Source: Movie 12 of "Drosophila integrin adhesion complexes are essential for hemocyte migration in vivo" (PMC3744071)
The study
The authors film hemocytes (immune cells) of the dorsal patches in living Drosophila pupae and use hemocyte-specific RNAi to test what adhesion-related proteins do in their migration and in their response to wounds.

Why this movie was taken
It is the wounding assay with zyxin (valium 10) RNAi in hemocytes, in a pupa about 3 h after pupa formation (APF). Hemocytes express GFP under hmlΔ-GAL4, shown in white; the epithelium is not labelled. Left panel, "before": 10 time points, clock 03:00 to 03:18. Right panel, "after": 30 time points, clock 03:21 to 04:19 (h:min, apparently APF). A pulsed UV laser wounded the dorsal epithelium between the two. Confocal frames every 2 min. The white ellipse in the right panel's first frame probably marks the wound. Scale bars 10 µm.

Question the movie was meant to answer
How do these hemocytes move and orient their protrusions before and after an epithelial wound, and does their behaviour relate to the wound site?

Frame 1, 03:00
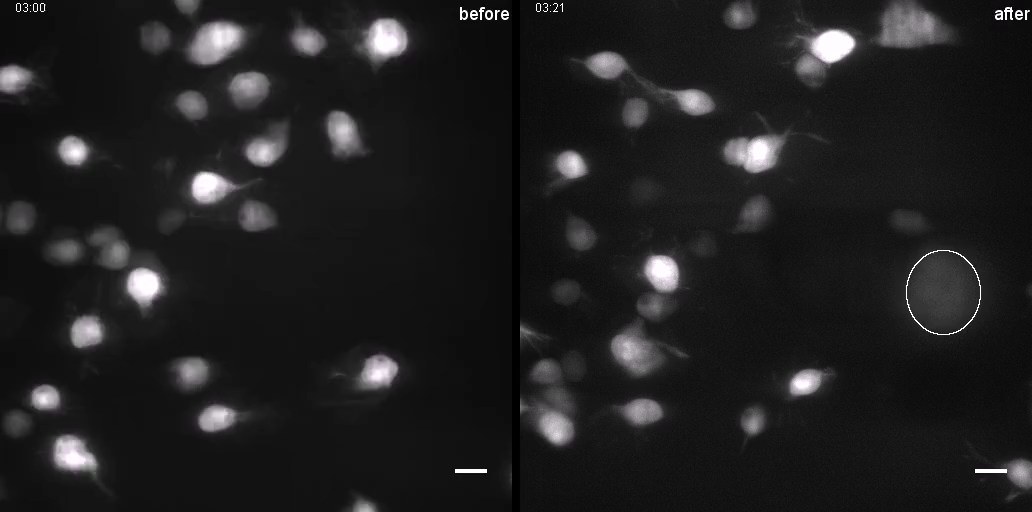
Drosophila hemocytes at this stage are mostly plasmatocytes, macrophage-like cells lying beneath the dorsal epidermis. In other work, those of the dorsal patches are largely sessile in the larva and become migratory around pupariation, when ecdysone rises. They crawl by pushing out actin-rich protrusions, gripping the substrate and retracting the rear, and damaged epithelium can bias this crawling toward a wound. Zyxin is a LIM-domain protein of adhesions and stressed actin fibres that helps recruit Ena/VASP, so its knockdown asks whether that link is needed for crawling or for wound attraction. The frames do not show how much zyxin remains.

Before wounding, the GFP-expressing hemocytes are compact bodies about 10 µm across, many with one or a few short processes pointing in different directions, so the population shows no shared polarity. Dim, blurred cells probably lie deeper.

At 03:21, soon after wounding, most hemocytes are still tens of micrometres from the marked site, which holds only a faint haze. Two are joined by a long, frayed process, either contact or incomplete separation. Another extends thin processes partly toward the wound side, while others point elsewhere. The hemocytes can therefore still form protrusions, but a collective wound response is not yet evident.

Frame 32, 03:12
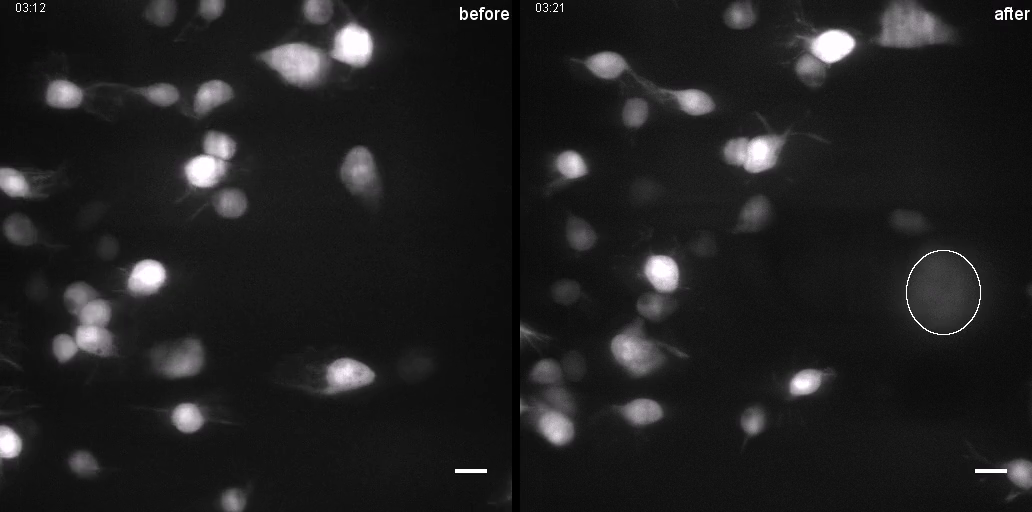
Before any wound, the zyxin-RNAi hemocytes are crawling actively but without a common direction. Several travel about 10 to 25 µm in 12 min, roughly 1 to 2 µm/min, while a bright central cell stays almost in place and keeps reshaping its processes. A large hemocyte elongates and speeds up toward a neighbour that approaches it; another moves behind a fan of protrusions pointing away from where the wound will be made. Protrusion and traction therefore work in these cells, although zyxin's contribution cannot be judged without a control or a measure of knockdown.

Two hemocytes that began well apart draw closer and by 03:12 meet through a long, frayed process. Such a link can therefore form by contact between separate cells and need not mean incomplete division. In a growing cluster, a second body emerges beside one cell, by sliding out from beneath it or by division.

The post-wound panel is still held at 03:21, so it adds nothing about attraction.

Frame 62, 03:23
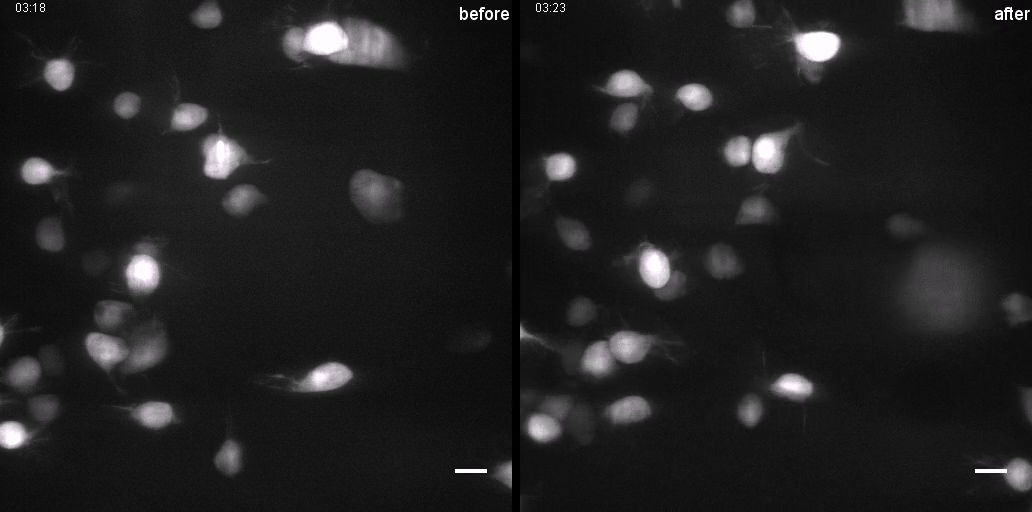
Over the last 6 min before wounding, the zyxin-RNAi hemocytes keep crawling without shared polarity, making and breaking contacts as they go. The large elongated hemocyte passes under or over its bright neighbour and emerges on the far side, about 20 µm on. It holds that course after wounding, so the encounter did not turn it.

The pair linked at 03:12 loses its link by 03:14. The pair joined at 03:21 is a new combination: one earlier member has probably reached a different, brighter neighbour, while its former partner lies just below. That link is gone by 03:23, so these contacts last only minutes.

Two minutes after 03:21, wound attraction is still unproven. A dim hemocyte seems to shift several micrometres toward the wound and another comes into view on its far side, but the spindle-shaped cell below continues slowly away, its processes no longer aligned with its path. The wound haze brightens slightly without resolving into cells; it is probably damage-related autofluorescence or out-of-focus GFP, rather than recruited hemocytes.

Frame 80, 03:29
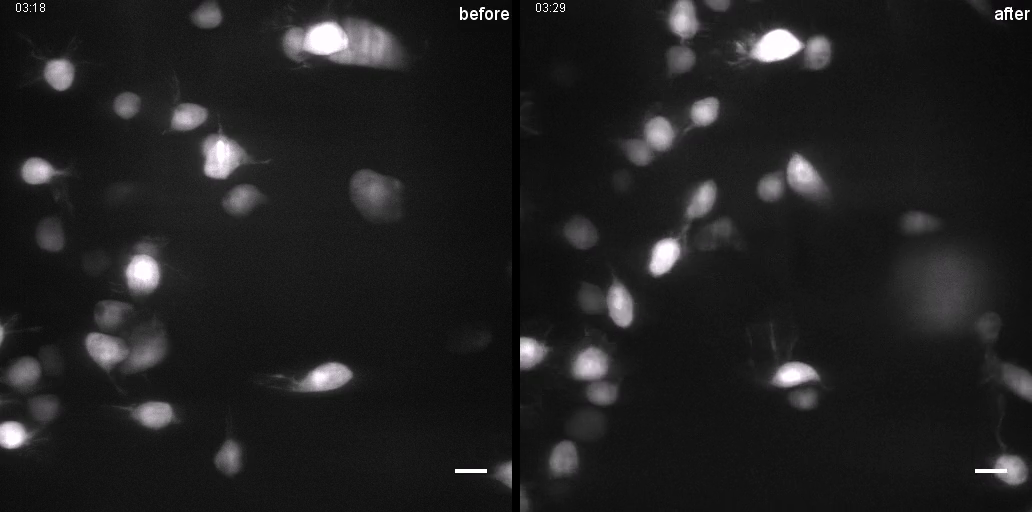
Eight minutes after 03:21, the zyxin-RNAi hemocytes are crawling and repolarising quickly, with the first hints of wound-directed movement but no collective response. A hemocyte on the wound's far side advances about 10 µm to the edge of the haze. The bright member of the upper pair turns its front: the long process that left the cell obliquely and curved over at 03:23 gives way by 03:27 to a broad, tapered front pointing at the wound, and the cell covers roughly 13 µm. Farther off, two adjacent hemocytes travel about 18 µm in the same general direction.

Others do the opposite: the brightest cell crawls away behind a fan of fine protrusions, and another leaves the field on the side far from the wound. The spindle-shaped cell has stalled, swapping a downward process for upward ones within 4 min.

Contacts still form as cells turn. The bright cell's former neighbour heads away from the wound, covering about 13 µm in the last 2 min, and is joined to another hemocyte by a frayed process. Whether that link pulls it or merely forms as the two meet is not visible. Such turnover implies working protrusion and adhesion, but few cells approach, so chance remains possible.

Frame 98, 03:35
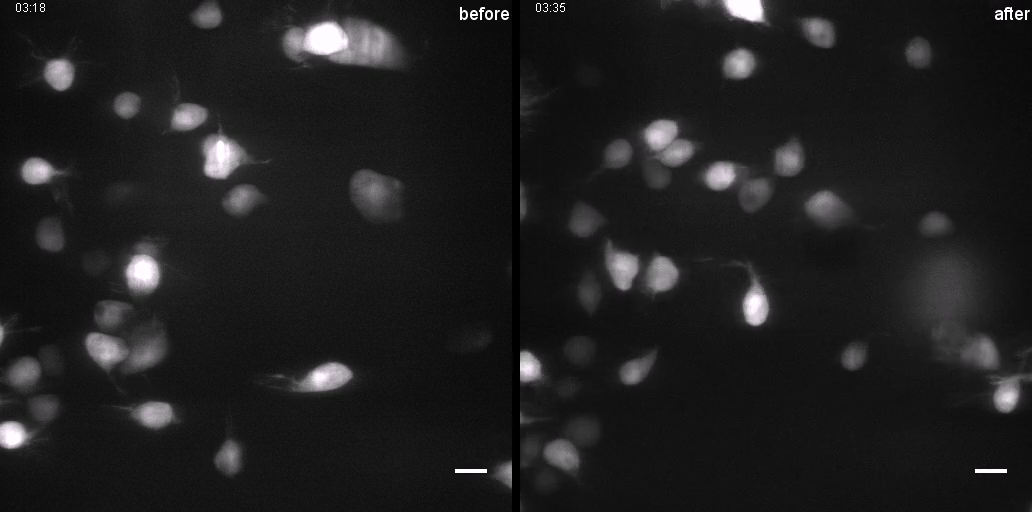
Wound attraction now looks more likely near the wound, where zyxin-RNAi hemocytes converge from several sides. Below it, the bright hemocyte with the long process advances about 23 µm, roughly 4 µm/min, along that process and then replaces it with a fan of fine protrusions. The elongated hemocyte ahead moves about 15 µm to the haze, and the spindle cell's dim neighbour closes steadily by some 20 µm. Above, the upper pair's bright member continues about 12 µm toward the wound and extends a thin process that way. Such persistence suggests a local damage cue biasing protrusion.

The response is incomplete. The stalled spindle cell restarts and follows its upward processes for about 25 µm, but they bend away from the wound and bring it no closer. The brightest hemocyte is leaving the field, and distant cells remain mixed.

The link that one neighbour shared with another hemocyte at 03:29 vanishes within 2 min without the two cells closing, which fits a passing contact better than one cell towing the other.

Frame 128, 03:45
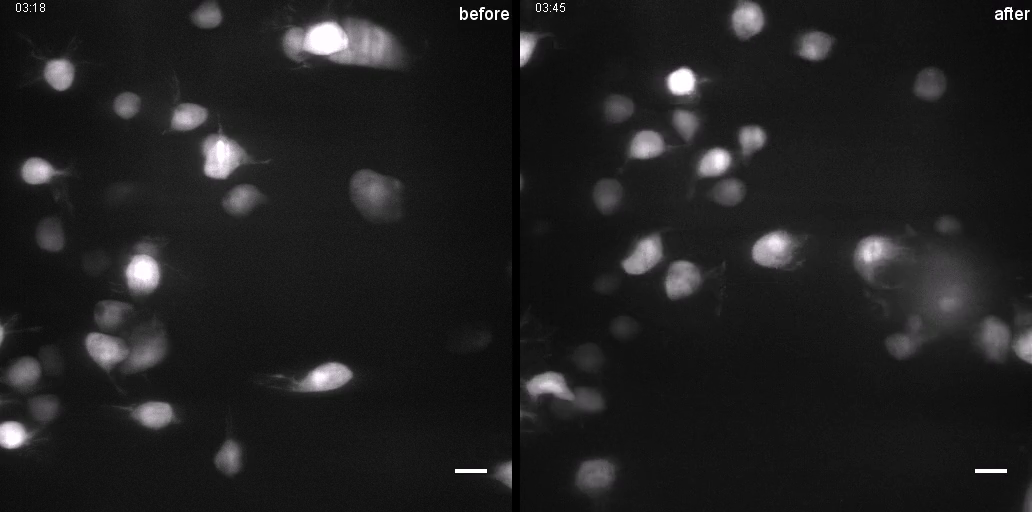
The wound now draws the nearer zyxin-RNAi hemocytes into oriented crawling, and some are gathering around its rim. The upper pair's bright member keeps its course for about 20 µm, at roughly 2 µm/min, with a frayed protrusive front facing the haze. The spindle cell first follows its bent process, then replaces it with wound-side protrusions over about 4 min and advances in that direction. Its response was therefore probably delayed rather than absent, with new protrusion overriding the old polarity.

Below the wound, the spindle cell's former dim neighbour comes within about 15 µm of the rim by 03:37, then slows from about 5 µm/min to less than 2 µm/min and creeps closer beside others, as if its directed run ends on arrival. By 03:45 a small body lies inside the haze, just as a compact body at the rim some 10 µm away disappears; it may be that cell entering, or a cell fragment.

The cluster farther from the wound loosens and rearranges; a cell about 60 µm away retreats roughly 12 µm. The cue therefore seems spatially limited or unevenly sensed. Any remaining zyxin is enough for turning and migration, or zyxin is dispensable for them.

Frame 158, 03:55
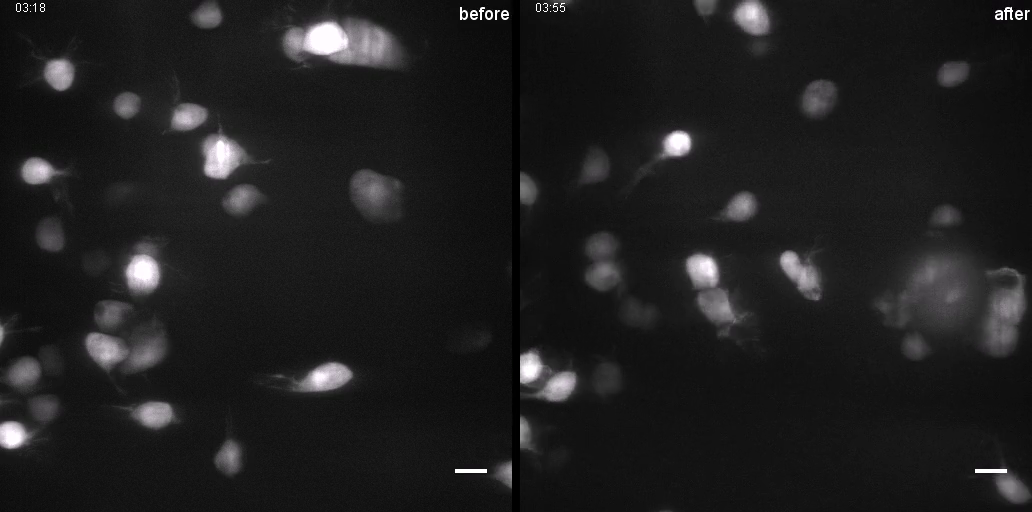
The nearer zyxin-RNAi hemocytes now switch from crawling toward the wound to spreading on it. The cell with the frayed front reaches the near rim by about 03:49, flattens over the haze and loses its compact outline. Two cells on the far side elongate along the rim, one ending in a ruffled sheet that by 03:53 arches over a GFP-poor space. Stopping and flattening suggest arrest at damaged tissue, perhaps to clear debris, although engulfment is not visible. The small body in the haze stays put, which fits debris or an arrested hemocyte equally: in the study's other wound movie that is probably the control, a hemocyte enters the haze and persists there as a similar small body.

Behind them, approach is slower. Two hemocytes collide, overlap and emerge still touching, about 10 and 19 µm closer, with branched protrusions wound-side. The cell ahead gains only about 10 µm as its body becomes two-lobed between diverging protrusions, probably competing fronts.

Farther off, the cue still looks weak. The brightest cell runs about 18 µm in 6 min, then nearly stalls with a long process pointing away, while its neighbours scatter or dim, probably moving deeper.

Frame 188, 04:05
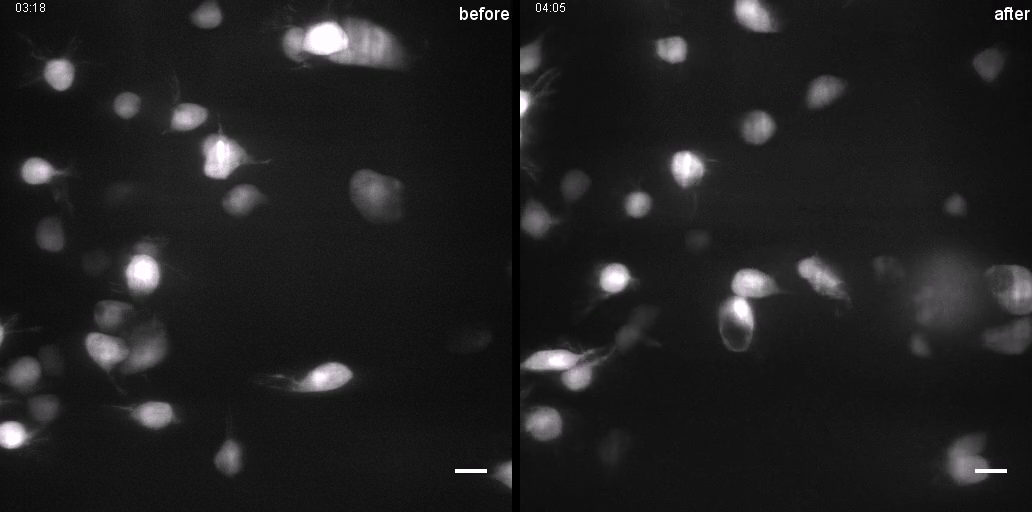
The zyxin-RNAi response now includes hemocytes from farther away, while cells nearer the wound slow and remodel. In the distant field, branched processes precede a bright hemocyte that then crosses about 25 µm in 4 min, roughly 6 µm/min, toward the wound. Another from above gets about 20 µm closer, so the cue's limited reach now looks less certain. Attraction is not uniform: one hemocyte travels about 32 µm the opposite way, brushing the brightest cell without turning back.

The trailing member of the touching pair changes most. From 03:57 several GFP-poor spaces appear within its frayed front, then become one large compartment as the process retracts. This is probably vacuole fusion or fluid uptake by closing membrane folds; engulfed unlabelled debris is possible. Similar compartments occur in unwounded control hemocytes of this study, so neither a wound nor zyxin loss is needed. Its partner advances about 16 µm, and the two-lobed cell draws in to a wound-side front.

At the far rim, the sheet that arched over a GFP-poor space curls into a rounded cell with a dark compartment. A fold closing round fluid or debris would do this; phagocytosis is possible but unproven. Near-rim cells dim, so continued spreading is unclear.

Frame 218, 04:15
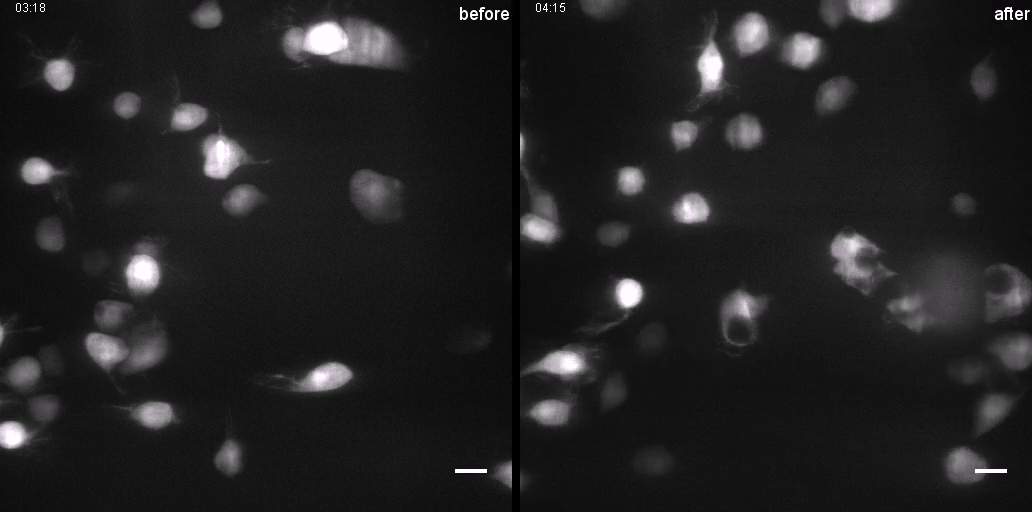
The zyxin-RNAi hemocytes keep arriving, and those close to the wound form more GFP-poor compartments. The touching pair's leading member catches the formerly two-lobed cell, moving about 30 µm in all, and by 04:11 their outlines merge, probably by overlap rather than fusion. The two-lobed cell does not keep its single front: at 04:09 it again spreads two arms, and dark spaces then appear between and behind them. That order suits membrane folds closing around fluid or debris, although gaps between overlapping cells could look alike.

A frayed hemocyte sharpens at the near rim by 04:11, where a faint patch had persisted since 04:05. It is therefore probably a cell that had dimmed there coming back into focus, and protrusive activity at the rim continues. The trailing cell keeps its large compartment but barely advances.

Recruitment widens. From 04:09, a hemocyte above follows a downward process at roughly 3 to 4 µm/min, ending about 19 µm closer, and a very bright one enters behind branched processes. Below, one of two overlapping cells elongates and separates toward the wound. Some distant cells still stall or drift away.

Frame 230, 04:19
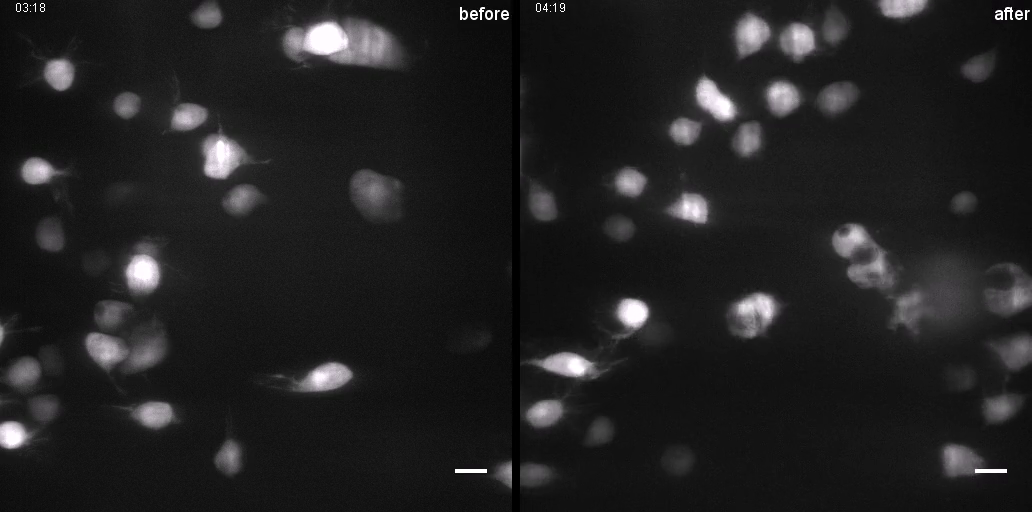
The zyxin-RNAi hemocytes end the movie still responding, but mostly by remodelling rather than closing the gap. The very bright cell above follows its branched processes about 8 µm by 04:17, then withdraws them and slows as it elongates toward the wound. Lower down, a spindle-shaped hemocyte grows a wound-side fan but hardly advances, while the round bright cell above it shifts about 6 µm along a process pointing mostly away.

The trailing cell's large compartment shrinks sharply within 4 min as its body compacts. That favours a fluid-filled vacuole or transient membrane folds over stable engulfed debris. The merged hemocytes nearer the wound resolve into two touching bodies with separate dark spaces, supporting overlap rather than fusion. The near-rim cell stays frayed and in place.

After an hour, a subset has reached or turned toward the wound. Zyxin knockdown therefore did not abolish orientation, but efficiency needs a control and a measure of depletion.

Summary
Hemocytes, macrophage-like immune cells beneath the epidermis, crawl by extending actin-rich protrusions, gripping and retracting the rear; tissue damage can bias where they protrude. Before wounding (03:00 to 03:18), the zyxin-RNAi hemocytes crawled at roughly 1 to 2 µm/min in unrelated directions, making and breaking contacts within minutes. Just after wounding (03:21 to 03:23) no collective response was visible. From about 03:29 to 03:45, nearer cells converged on the wound from several sides, some reaching 4 to 5 µm/min; one spindle-shaped cell first followed its old process, then replaced it with wound-side protrusions.

Around 03:49 to 03:55, arriving cells slowed and spread at the rim, probably engaging damaged tissue. After about 03:55, some farther hemocytes approached, one at about 6 µm/min, while others stalled or left. Cells near the wound formed GFP-poor compartments, one shrinking by 04:19. The hemocytes thus kept protrusion, turning and arrest at the wound, through residual zyxin or without needing it.

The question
The movie answers this partly. Before wounding, hemocytes move and protrude without a shared direction. Afterwards, nearer cells relate to the wound: at 03:45 a frayed front faces it and cells sit around its rim, and by 04:19 a group occupies its near side and others its far side. Within about 60 µm, automatically linked cells drifted toward the wound at about 0.9 µm/min in the first 24 min, against 0.2 µm/min, within chance, before it; the bias then faded as cells arrived. The wound haze stayed in place, so this is not tissue drift. The response is uneven and incomplete, since several distant cells stay mixed or move away.

Zyxin's role needs more animals. In the study's labelled unwounded movie, tracked zyxin-RNAi hemocytes move faster than controls, about 3.8 against 2.1 µm/min, and the wound movie that is probably the control shows no stronger gathering than this one. Nothing here suggests that knockdown slows migration or blocks recruitment, but these are single pupae, with no measure of depletion. By contrast, in other work loss of integrin-complex proteins impairs hemocyte migration while sparing repolarisation to wounds (PMC4194352).

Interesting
1. GFP-poor compartments appear in hemocytes near the wound from about 03:57 and are not evident before wounding in this pupa. Unwounded control hemocytes of the study can hold similar ones, and so does a cell at the rim of the probable control wound, so they are specific neither to wounding nor to zyxin loss. At the far rim a sheet arches over such a space before it closes (03:53 to 04:05), and another compartment shrinks by 04:19; both suit folds taking up fluid. Vacuolated hemocytes later in metamorphosis have been linked to phagocytosis and matrix secretion (PMC3863427). Their presence is fairly sure, their identity is not. Fluid dextran, a membrane marker and a phagosome reporter would separate the options.

2. Recruitment is staggered: nearer cells respond by about 03:35, while beyond about 80 µm the inward bias rises from about 0.1 to 0.4 µm/min only after about 03:45. In pupal wings a similar outward wave of responsiveness fits an attractant spreading at about 200 µm²/min (PMC4985561). Relay between hemocytes or differing readiness could also explain it. Confidence is moderate, because this is one wound. Response delay could be plotted against distance over many wounds.

3. Some hemocytes overlap or brush past without turning back (03:12 to 03:18, and again by 04:05), whereas colliding embryonic hemocytes repel each other (PMC4398973). Repulsion may be weaker at this stage or with zyxin reduced, or the cells may pass at different depths. Confidence is low. Three-dimensional two-colour tracking of collisions in control and zyxin-RNAi pupae would test this.

